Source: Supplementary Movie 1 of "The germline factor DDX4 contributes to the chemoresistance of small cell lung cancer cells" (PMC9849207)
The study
DDX4 is an RNA helicase best known from germ cells and also found in some cancers. The authors made human small cell lung cancer lines (H69AR and SHP77) that overexpress DDX4 from the strong EF1α promoter, with NanoLuc (LUC) lines as controls, and lines with DDX4 disrupted by CRISPR, with scrambled-guide (SC) controls. They ask what DDX4 does in these cells.

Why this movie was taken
It is one of two movies cited for the overexpression experiment. The file has no label, so it is unsure whether it shows DDX4-overexpressing cells or the LUC control, and which line; H69AR is likely. Live cells in a culture well, single greyscale transmitted-light panel, no fluorescent marker. The methods give a 10X objective on an EVOS microscope, with one image every 30 min for about 48 h for H69AR (every minute for SHP77); 97 frames would fit the H69AR schedule. No clock or scale bar.

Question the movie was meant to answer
What shapes do the cells take over time, and how do they behave?

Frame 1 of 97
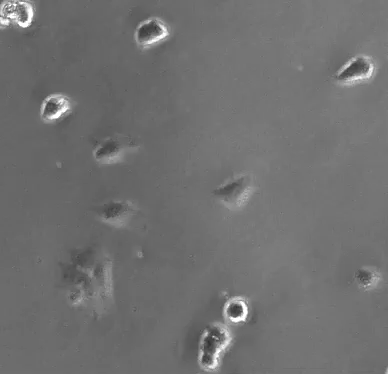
These are human small cell lung cancer cells, probably H69AR, sparse enough that most stand alone on the plastic. Small cell lines often grow as floating clumps, but H69AR, a doxorubicin-selected derivative of H69, attaches. An attached cell's shape reflects a balance: actin polymerisation pushes its edge outward, integrin adhesions hold that edge down, and actomyosin tension and the cortex pull it back toward a sphere. DDX4 is an ATP-dependent RNA helicase that, in germ cells, works in RNA granules and the piRNA pathway. If it changes which messages cancer cells translate, adhesion, motility or division could shift, and shape over time would be a readout. The file doesn't say whether these cells carry DDX4 or the LUC control, so I can't credit any shape to DDX4.

The population starts out mixed. Several cells are well spread, with a thicker dark body and a thin, low-contrast skirt; one group has flattened into a broad, irregular patch. Others are thicker, with bright phase halos, and a few of these taper to one end, suggesting polarity, though not yet movement. One cell is a near-perfect sphere beside a compact, elongated cluster; it could be entering mitosis, weakly attached or dying. The lumpy, very bright cells at the upper edge may be unhealthy.

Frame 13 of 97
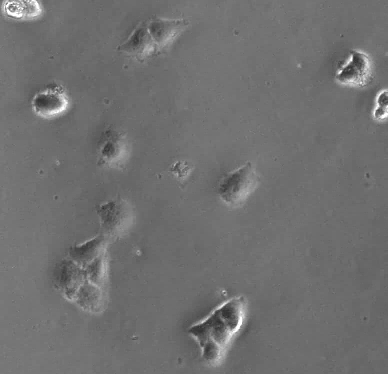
The cells are spreading and joining into small epithelial-like islands, over about 6 h if the schedule is 30 min. The sphere I thought might be mitotic or dying was neither: it elongates against the neighbouring cluster, stays attached, then flattens into it, leaving one tapered island with taut, nearly straight edges. Such edges suggest actomyosin tension strung between adhesion points at the corners, with cell-cell junctions holding members together. Which junctions is open: an adherent H69 subline lacked E-cadherin (PMC4069054).

The compact cell near the top sends out thin processes first, then flattens within a few hours into two bodies with a clear boundary. It could have been a freshly divided pair or two tightly packed cells; I see no division. The broad patch now shows several cell outlines, partly from sharper focus, and a narrow bridge links it to its once-solitary neighbour.

Lone cells reshape their edges but barely travel, so contacts here come mostly from local spreading. Some cells are only loosely held: the small one at lower right vanishes early, and loose bodies drift in near the upper-right cell. One leaves within about 1 h, while a pair of touching lobes lodges at the right margin and stays.

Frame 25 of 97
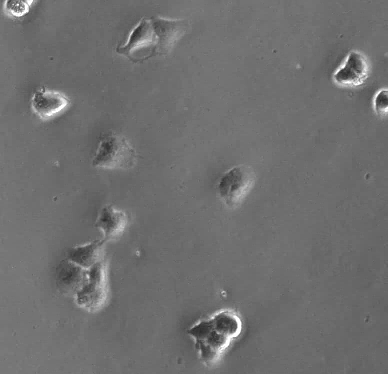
Adhesion and contraction are now pulling different cells in opposite directions, so the spreading I described earlier was not one-way. The tapered island holds its taut shape for the first couple of hours (if 30 min per frame), then draws in its upper corner and rounds up, its cells thick and sharply bounded. Probably adhesions there let go under actomyosin tension while cell-cell junctions held. A bright, lumpy body appears briefly on its edge, with a loose sphere nearby; both are gone by now. They could be drifting dead cells or material shed by the island.

The bridged cell also pulls in its skirt, leaving concave edges and a narrow tether to its neighbours. Meanwhile, the lone cell above it fans out a broad lamella, and one member of the upper pair gathers its thick body to one side of a thin, curved sheet. The oval cell becomes a teardrop but stays put, so it polarises in shape without migrating. I see no clear division.

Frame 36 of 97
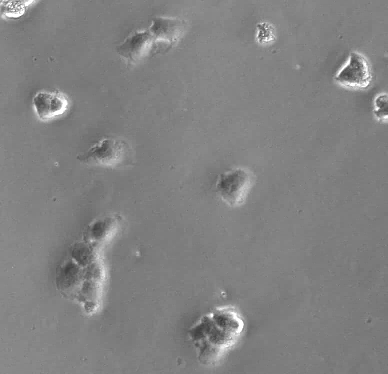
The bridged cell is now being gathered into the island below it. Its tether stays narrow for about 3.5 h (if 30 min per frame), then shortens and thickens as the cell body shifts toward its neighbours, leaving one column with a smooth, continuous outer margin. The contact evidently bears load, so actomyosin tension probably pulls the cell in through junctions as its own adhesions yield.

The lone cell above it gives up its broad shape for a pointed process, while keeping a thin sheet at the opposite side; it hardly travels, so this is polarity without sustained migration. The upper pair draws into two bodies with a narrower join.

The tapered island's rounded cell briefly turns lumpy, with a sphere at its edge, then looks smooth again. Since this happened before at that island, blebbing now competes with my drifting-debris idea. A granular body arrives abruptly near the top and stays put, probably a dying cell that settled. At the right margin, two lobes show again after several hours of one smooth outline. The pair that lodged there early was already two-lobed, so two neighbours shifting in and out of view fit better than cytokinesis.

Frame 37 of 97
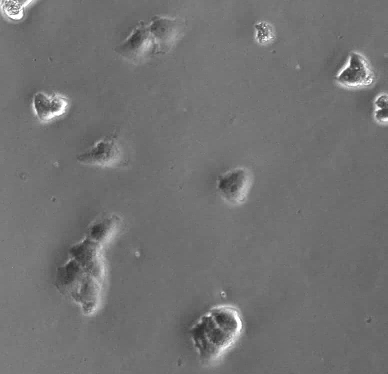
The islands hold together through this single step (about 30 min, if the schedule is right) while their margins keep remodelling. In the tapered island, the rounded cell's broken upper rim becomes a smooth, continuous arc, and sharper boundaries separate the cells beneath it. The cell has probably pushed out a low lamella or smoothed its cortex; the quick loss of lumps fits reversible blebbing better than debris, though a drop in background light also raises the contrast of those boundaries.

The column stays joined and its free side turns from rounded to angular, as if its cells are re-spreading between anchor points. In the upper pair, the gap beside the join fills in, so the contact is broadening again after narrowing earlier. The lone cell's body draws further into its pointed shape without travelling.

The right-margin pair now shows a deeper waist between two similar lobes. Two cells that keep touching explain this more simply than cytokinesis, because two lobes were there hours before; the frame edge cuts the pair off, and I saw no chromosomes separate.

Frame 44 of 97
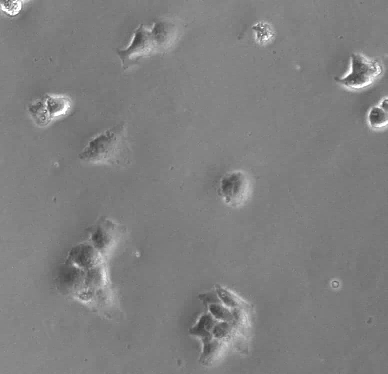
Adhesion is winning again in the tapered island: the cells that had rounded up re-spread over about 3.5 h (if 30 min per frame). Pointed corners with inward-curving edges come first, on the side away from the smooth rim. The rim itself holds for most of the interval, then within one or two frames gives way to a thin skirt and several separately outlined cells. New adhesions probably took hold until the contracted cortex yielded. The extra outlines come from flattening; I see no division.

The column's lower end sends out a narrow process with a knobbed tip, which then fills in as a broad lamella, while a taut arc links both ends. The lone cell likewise extends a point, then widens it into a sheet, without travelling.

The heart-shaped body at left resolves within about 2 h into two touching parts, a granular one that flattens and a thick, smooth one. It didn't round up first, so these are more likely two packed neighbours than new daughters. The right-margin lobes are now visibly unequal, which again fits two different cells in contact.

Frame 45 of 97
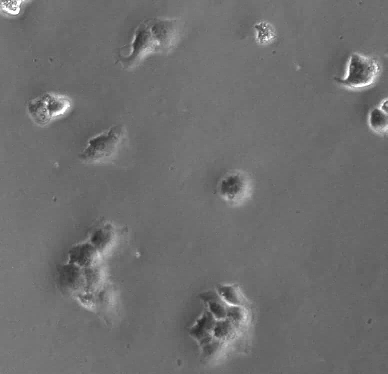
The cells are remodelling their edges in opposite directions within one step (about 30 min, if the schedule is right), while both islands stay joined. In the tapered island, the narrow cell along the upper margin broadens into a blunter body with a bright, sharp border against its neighbours. It may be thickening there as tension along its outer edge relaxes. The inward-curving lower flank partly fills in, consistent with continued re-spreading.

The column's top cell instead pulls in part of its skirt, leaving a small patch or strand beyond its edge, probably a retraction remnant. The taut arc looks less continuous, and the lower lamella narrows to a point.

In the upper pair, a thin sheet fills the notch between the two bodies, broadening their contact again. The lone cell loses some of its sheet without travelling.

The right-margin lobes persist, unequal as before, so two touching cells remain the best reading. I see no division.

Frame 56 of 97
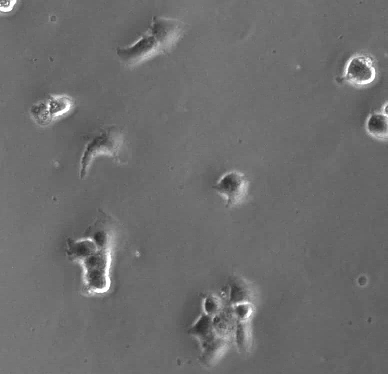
Contraction now wins in the column, and quickly: its lower cells keep a broad, even advancing lamella for about 3.5 h (if 30 min per frame), then lose nearly all of it within about 1.5 h, ending as a thick, smooth-edged block. By the end, the column's outline covers about a third less area. The slow build-up and sudden loss suggest adhesions failing together under actomyosin tension while junctions hold. The top cell keeps its skirt, so the release is local.

The tapered island first pulls into a star with deeply concave edges between anchored points. Some edges then fill in, while two cells round up inside it. These could be premitotic or simply contracting; I see no division. The pair at left keeps its granular and smooth parts side by side, and the upper pair draws out into a single straight-edged spindle, its join now hard to trace.

The lone cell bows into a crescent with a long arm, still barely travelling, and the central round cell puts out short points. The granular body near the top disappears within about an hour, so it was only loosely held.

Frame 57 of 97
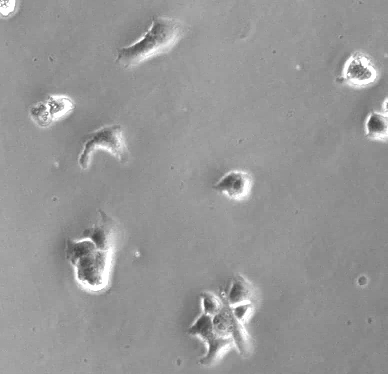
The column is still contracted after its sudden release, and its lower cells are now packing together. Within one step (about 30 min, if the schedule is right), they shorten into a broader, rounded block, and the inward-curving side fills out. With few adhesions left to hold corners, cortical tension and cell-cell contacts probably set this outline. The top cell stays spread, still joined across a visible boundary. The exposure is brighter from here on, so a stronger halo alone doesn't mean that a cell has thickened.

In the tapered island, one of the two rounded cells is already angular, wedged between its neighbours, with no sign of division. That weakens my premitotic idea for it and favours brief contraction; the other stays compact. The lower flank curves further inward between anchored points, consistent with tension.

The central cell loses its lower point but keeps the side one, so its several protrusions reduce to a single axis. The lone cell shortens its long arm and extends the opposite one, evening its arch with little travel. The right-margin cell squares off, suggesting new anchorage.

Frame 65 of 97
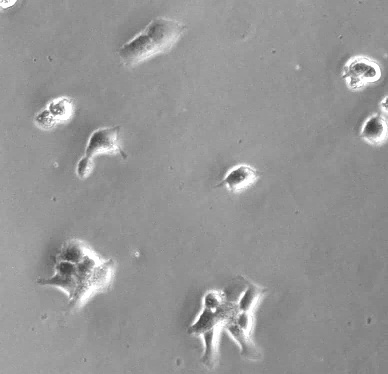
The column has swapped which end is anchored. Over about 2.5 h (if 30 min per frame), its packed lower cells separate into distinct bodies and put down a small foot, while the top cell keeps its skirt. That skirt then vanishes within about an hour, and the upper end becomes a smooth dome as pointed corners spread from the lower side. New adhesions below probably let actomyosin tension, carried through junctions, pull the top cell free, so the island shifts toward its new anchors.

The tapered island opens a deep cleft between two long, strained lower legs; its remaining compact cell stays rounded, with no division.

The lone cell first lengthens one arm, which thins within about 1.5 h to a neck with a swollen tip, then partly thickens again. This is probably a stretched process holding cytoplasm; a second cell is possible. The central cell gains an opposite point, replacing the single axis I described with a bipolar shape. The spread cell at upper right gives up its pointed process and rounds into two dark bodies beside a granular lobe. Two dark parts showed there in the first hours too, so two contracting neighbours are likelier than a fresh division.

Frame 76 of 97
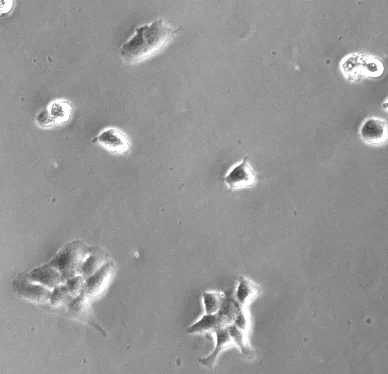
The column is spreading again, and its new anchors now hold on almost every side. Over the first 2 h (if 30 min per frame), its right and upper edges flatten into a low skirt, and the boundaries between its cells become distinct. The left side follows more slowly: its narrow point widens, two corners pull an inward-curving edge taut between them, and that edge then fills into a broad front. Actin-driven protrusion probably sets the corners first, with lamella following along the stretched edge. Many more cell outlines appear, but I see no division, so the flattening probably reveals cells that were stacked. A thin sheet with a long tail appears below only at the end.

The lone cell's swollen tip is gone within about an hour, favouring a retracted process over a second cell; its body fans out, then contracts to a bright teardrop. In the tapered island, the compact cell flattens into a square without dividing, and the cleft shallows late as the legs shorten.

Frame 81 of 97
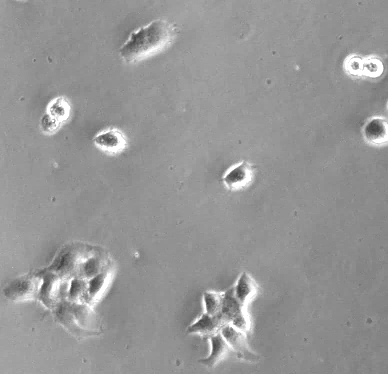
The column is now letting one of its cells move out while staying attached to it. Over about 1.5 h (if 30 min per frame), the cell on the left draws its broad front into a point and advances, as a bright crescent opens between it and the neighbour behind. The crescent is probably a junction peeling apart or a thickened cell edge. The cell then becomes a blunt block on a narrower neck, so its traction seems to outpull part of the contact without breaking it. Below, the long tail shortens more slowly as the thin sheet beside it broadens; the tail was probably an early anchor for lamella.

In the tapered island, the lower legs widen into distinct, flatter cells and the cleft narrows.

At upper right, the granular lobe is drawn in within one step, leaving two smooth, similar spheres that persist for 2 h and pivot together. Their two dark bodies had sat side by side for hours before this, so the change is rounding, with no new division seen. They are probably two loosely attached neighbours; daughters of an earlier division remain possible. The lone teardrop and central cell retract points without travelling.

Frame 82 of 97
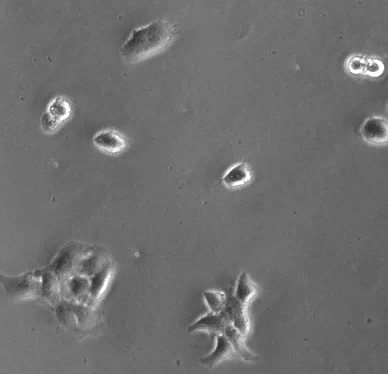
The column's leading cell keeps pulling outward without breaking free: within one step (about 30 min, if the schedule is right) its blunt front advances past the frame edge, while a narrower neck still joins it to the island. Forward traction is probably outpacing junction loss. The crescent behind it dims rather than widening, so the contact isn't visibly peeling further. Within the column, one cell now has a rounder, sharper boundary, perhaps thickening under compression; it could be rounding for mitosis. The thin lower sheet stays spread, with a faint fringe beyond its margin, so this side keeps its anchorage. The exposure has dropped, which makes thin parts look fainter without any real retraction.

The tapered island tightens again. Its upper-left cell goes from square to wedge-shaped, and the notches on either side deepen as its neighbour's edges curve inward. Actomyosin tension probably draws in the free edges while corner adhesions and junctions hold.

The central cell loses its upper corner but keeps a thin side process, and the lone teardrop becomes more lens-shaped. Neither travels. The paired spheres remain joined, showing neither re-spreading nor separation.

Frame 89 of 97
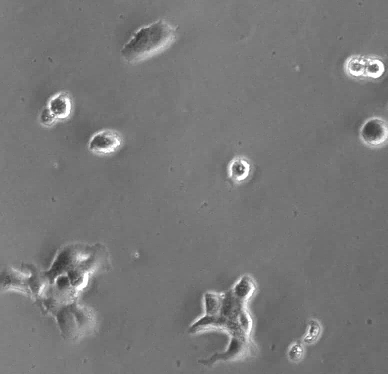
Contraction wins again in the column, but only along one flank. The cells there hold a long, straight, taut margin for about 1.5 h (if 30 min per frame), then it collapses inward within about an hour, as if strained adhesions failed together. The flank cell ends up compact against the round cell I thought might be mitotic. The paired dark bodies are most simply these two neighbours, and I see no division. A thin hooked sheet stays behind at the upper corner, and the lower sheet persists beyond a new waist. The leading cell remains tethered.

In the tapered island, the right lower leg pulls back late into a low skirt while the left one lengthens into a thin tail. One smooth arch now spans the cleft, probably tension-bearing. The upper-left cell squares off again.

The central cell loses its process and rounds up, so it may be premitotic or detaching. Two granular bodies arrive abruptly beside the island, probably settling dead or loose cells.

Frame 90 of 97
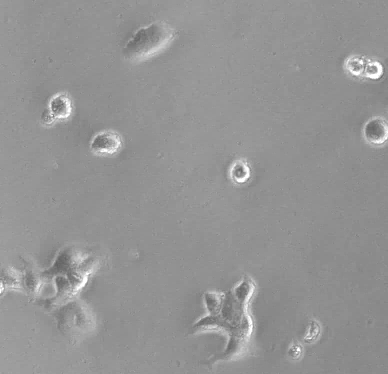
The column's cells are rearranging around their remaining contacts, and the suspected mitotic cell is losing its round shape. Within one step (about 30 min, if the schedule is right), its outline becomes angular and it stays pressed against the compact flank cell. That favours a briefly rounded cell now shaped by its neighbours, and weakens my mitotic idea. A rounded clear space between it and the leading cell, small and faint 1 to 1.5 h ago, is now distinct, with strands of cell above and below. The leading cell's pull is probably opening the middle of the contact while its edges still hold. Contrast drops in this frame, which makes the hooked upper sheet too faint to call retracted.

In the tapered island, the lower right leg's thin tail shortens and its body fills out, while the rounded upper-right cell draws to a point, consistent with local release below and re-anchoring above.

The central cell stays round and undivided. The paired spheres tilt but remain joined, and the two granular bodies hardly move, so they are at least loosely settled.

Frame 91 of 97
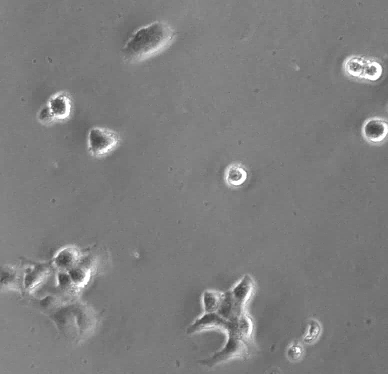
The lone cell is re-anchoring: within one step (about 30 min, if the schedule is right) its oval body becomes a triangle with blunt corners and nearly straight sides. New adhesions probably hold the corners while cortical tension straightens the edges between them. It hardly travels.

In the column, the top cell bulges into a smooth dome above the two compact cells, suggesting that it has thickened as cortical tension outweighs its adhesion. Sharper focus exaggerates this, but also shows the hooked sheet persisting as a thin skirt with a short spike, so it had not retracted. The leading projection now resolves into at least two bodies, correcting my single-cell reading; an upper strand still joins them to the column, and the clear space is less distinct.

In the tapered island, both legs fill out around the persistent arch and the lower one extends its tip again, consistent with renewed anchorage. The round central cell shifts slightly, probably weakly attached. It and the paired spheres show no division.

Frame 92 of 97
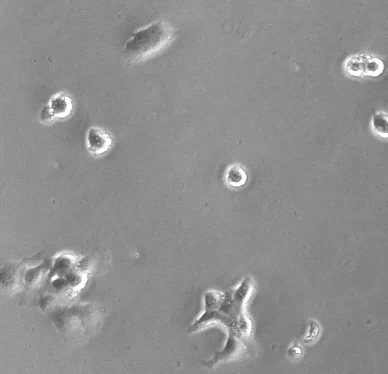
The lone cell's new anchorage doesn't hold: within one step (about 30 min, if the schedule is right) it pulls in its far corner and rounds from a triangle into a short teardrop. The straight-sided shape I read as re-anchoring was therefore brief, and cortical tension has probably overcome young adhesions.

The round right-margin cell shifts sideways by a sizeable fraction of its width, partly leaving view without a visible lamella or trailing tail. Rolling or drifting on weak attachments fits better than crawling. The paired spheres pivot level again, still joined, while small blebs protrude more clearly at their shared upper edge. That suggests cortical instability or stress; it doesn't show division.

The column's top dome flattens onto the compact cells, as if the cluster is packing tighter, though softer focus blurs its boundaries and thin sheets. In the tapered island, the lower leg narrows toward a knobbed tip while the arch persists, consistent with tension against a remaining anchor. The central cell stays round and undivided.

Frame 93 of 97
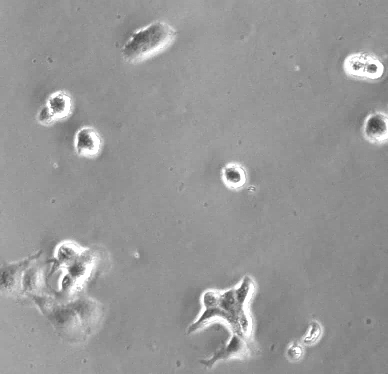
The column is probably losing its upper link to the leading cells. Within one step (about 30 min, if the schedule is right), the strand that spanned them becomes a tapered spike with a free-looking tip, facing short, dark stubs on the column's flank. Continued traction has probably broken that contact, leaving retraction fibres, though better contrast could exaggerate the gap. A lower strand still ties the leading cells to the thin lower sheet, so they haven't separated fully. Beside the gap, the top cell rounds back into a dome, as expected if it lost an anchor and its cortex took over.

The lone cell shifts by about a third of its width with no visible lamella, and the right-margin cell swings back into view. Such displacement supports weak attachment over crawling. The paired spheres seem to lose their clear cleft and draw into one capsule around two dark bodies, but halos are stronger and more saturated in this brighter frame and may simply fill the cleft. In the tapered island, the upper-left cell rounds while the arch holds. I see no division.

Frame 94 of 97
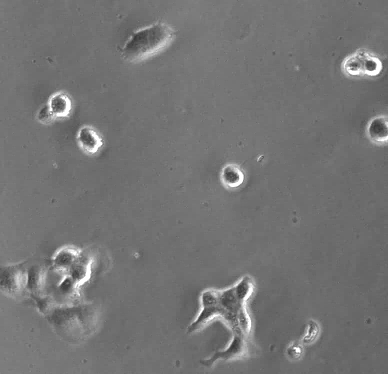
The leading cells still sit close against the column, and whether their upper link has really broken is now less certain. Within one step (about 30 min, if the schedule is right), the free-looking spike shortens into a smooth, tapering upper margin and the dark stubs on the column's flank fade. Contrast is at least as good as before, so lost focus doesn't explain this; recoil of retraction fibres would. The column's top cell settles from a tall dome into a broader, lower arc, so its rounding last step was brief, probably because its neighbours share the load again.

The paired spheres show their cleft once more in this dimmer frame, with the small blebs still above it, so the single capsule I described was not fusion or lasting compaction. The lone cell narrows into a tilted lens with a lumpy margin at one end, suggesting blebbing rather than a lamella.

In the tapered island, the upper-left cell turns angular again and the arch holds, consistent with continued tension between anchors. I see no division.

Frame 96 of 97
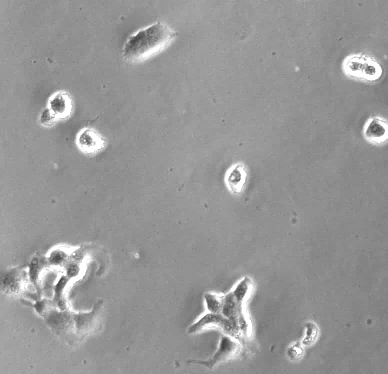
The column and the leading cells are now joined above as well as below, so the broken upper link I suggested earlier looks wrong, or it was quickly remade. Over two steps (about 1 h, if the schedule is right), the inner leading cell comes up against the top cell, so cells ring the clear space. The compact cell beside that space stretches into a narrow strand reaching the lower sheet, and a continuous, inward-curving margin now runs down the flank to a spike on that sheet. Actomyosin tension is probably being carried through these contacts between upper and lower anchors. The outermost cell looks thicker, held by thinner bridges, though a brighter exposure strengthens its halo.

The central cell goes from round to oval to a two-pointed lens without dividing, which favours re-anchoring over mitosis. The lone cell's lumpy end smooths, as reversible blebbing would.

In the tapered island, the lower leg broadens behind a thin tail, while the upper-left cell's edges curve inward. The paired spheres' cleft fades again, as it did in the last bright frame, so I still wouldn't infer fusion.

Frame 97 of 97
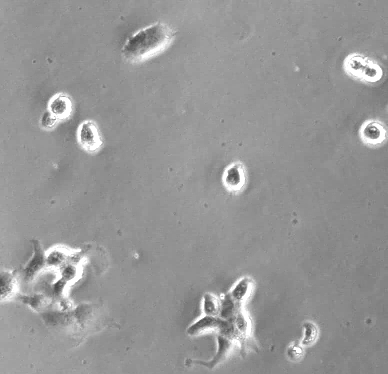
The ring of cells around the column's clear space is coming apart as its members pull in different directions. Within this last step (about 30 min, if the schedule is right), the inner leading cell swings upright into a long, tapered body pointing past the top cell, while the outermost cell shifts away, partly out of view, held mainly by a lower strand. Traction has probably outpulled their mutual contact. The flank's spike on the lower sheet is no longer visible and the curved margin shortens, consistent with lost anchorage. The sheet itself pushes a thin, fringed edge outward by roughly a third of a cell's width, so it is spreading as the flank lets go.

In the tapered island, the upper-left cell narrows to an oval and the lower leg thins toward a knobbed tip, so tension persists. The central cell loses its points and rounds, so the re-anchoring I suggested didn't last. The lone cell again shifts without a lamella.

I saw no clear division in the frames followed; shape cycled between spreading and contraction. Without a label or control, DDX4 can't be credited.

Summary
These cells, probably H69AR, take their shape from a contest: actin-driven spreading and substrate adhesion against actomyosin tension and cortical rounding, with cell-cell contacts sharing the load. This mechanism is inferred; the movie shows only shape. Times assume 30 min per frame.

Over the first 6 h, cells flattened and a sphere joined a neighbouring cluster. By 17.5 h, a tethered cell had been drawn into the column. The tapered island rounded up in part, then re-spread by 21.5 h as several outlined cells. The column lost its broad lower lamella within about 1.5 h, by 27 h, re-anchored at its other end by 32 h, and spread widely by 37.5 h. From about 38 h, leading cells pulled outward; a flank collapsed between 42 and 43 h, and by 48 h the column was a loose network around a clear space. The tapered island stayed connected, with long legs and concave, probably tension-bearing edges. Most solitary cells ended compact, having travelled little; the upper-right and right-margin cells ended as spheres that stayed round for hours.

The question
The movie answers this partly. It shows the shapes well: spheres, teardrops, triangles, thin fans and crescents among lone cells, and flat islands with pointed legs (frames 1, 44, 76, 91 and 97). Behaviour is dynamic but mostly local. Cells repeatedly spread and contract, islands reshape while largely holding together, and sustained movement appears mainly in the column's leading cells (frames 77 to 97). I saw no lasting switch of the whole population to a single shape and no clear division.

The movie can't say what DDX4 does. The file identifies neither line nor genotype and follows few cells. Supplementary Movie 2, probably its companion, looks different: islands loosen, many cells become long and travel, and cell cover rises from about 17 to 31% of the field, against about 11 to 14% here. It is unlabelled too, and one field each can't separate genotype from seeding density or well. Labelled, replicated DDX4 and LUC movies scored blind would be needed.

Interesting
1. From 21.5 to 48 h, the outlines of the lone and central cells shrink by about a third and a quarter, while the tapered island gains about a tenth and the column about half. Neighbours may support adhesion or survival, or isolated cells may suffer more from culture stress. Confidence is low, with so few cells. Vary seeding density, block whichever cadherin these cells express (an adherent H69 subline lacked E-cadherin, PMC4069054) and add a caspase reporter, with unimaged wells as controls.

2. The column's margins build over hours but collapse within one or two (near 27 and 42.5 h). In the first collapse, its outline shrinks by a third in 2 h, then takes about 7 h to recover. Adhesions may fail together once tension passes a threshold. I'm fairly sure of the asymmetry in time, less of the cause. Combine paxillin imaging, traction force microscopy and mild myosin or ROCK inhibition.

3. No division was clear in 48 h, although more outlines appeared in islands, and a body at upper right rounded into two joined spheres by 38 h. Two dark parts were visible in that body from the first hours, so it was probably a pair throughout. The lack of division could mean slow cycling or divisions hidden in islands, and unstacking may explain the extra outlines. Confidence in any one is low. H2B and membrane reporters with EdU labelling would separate them.

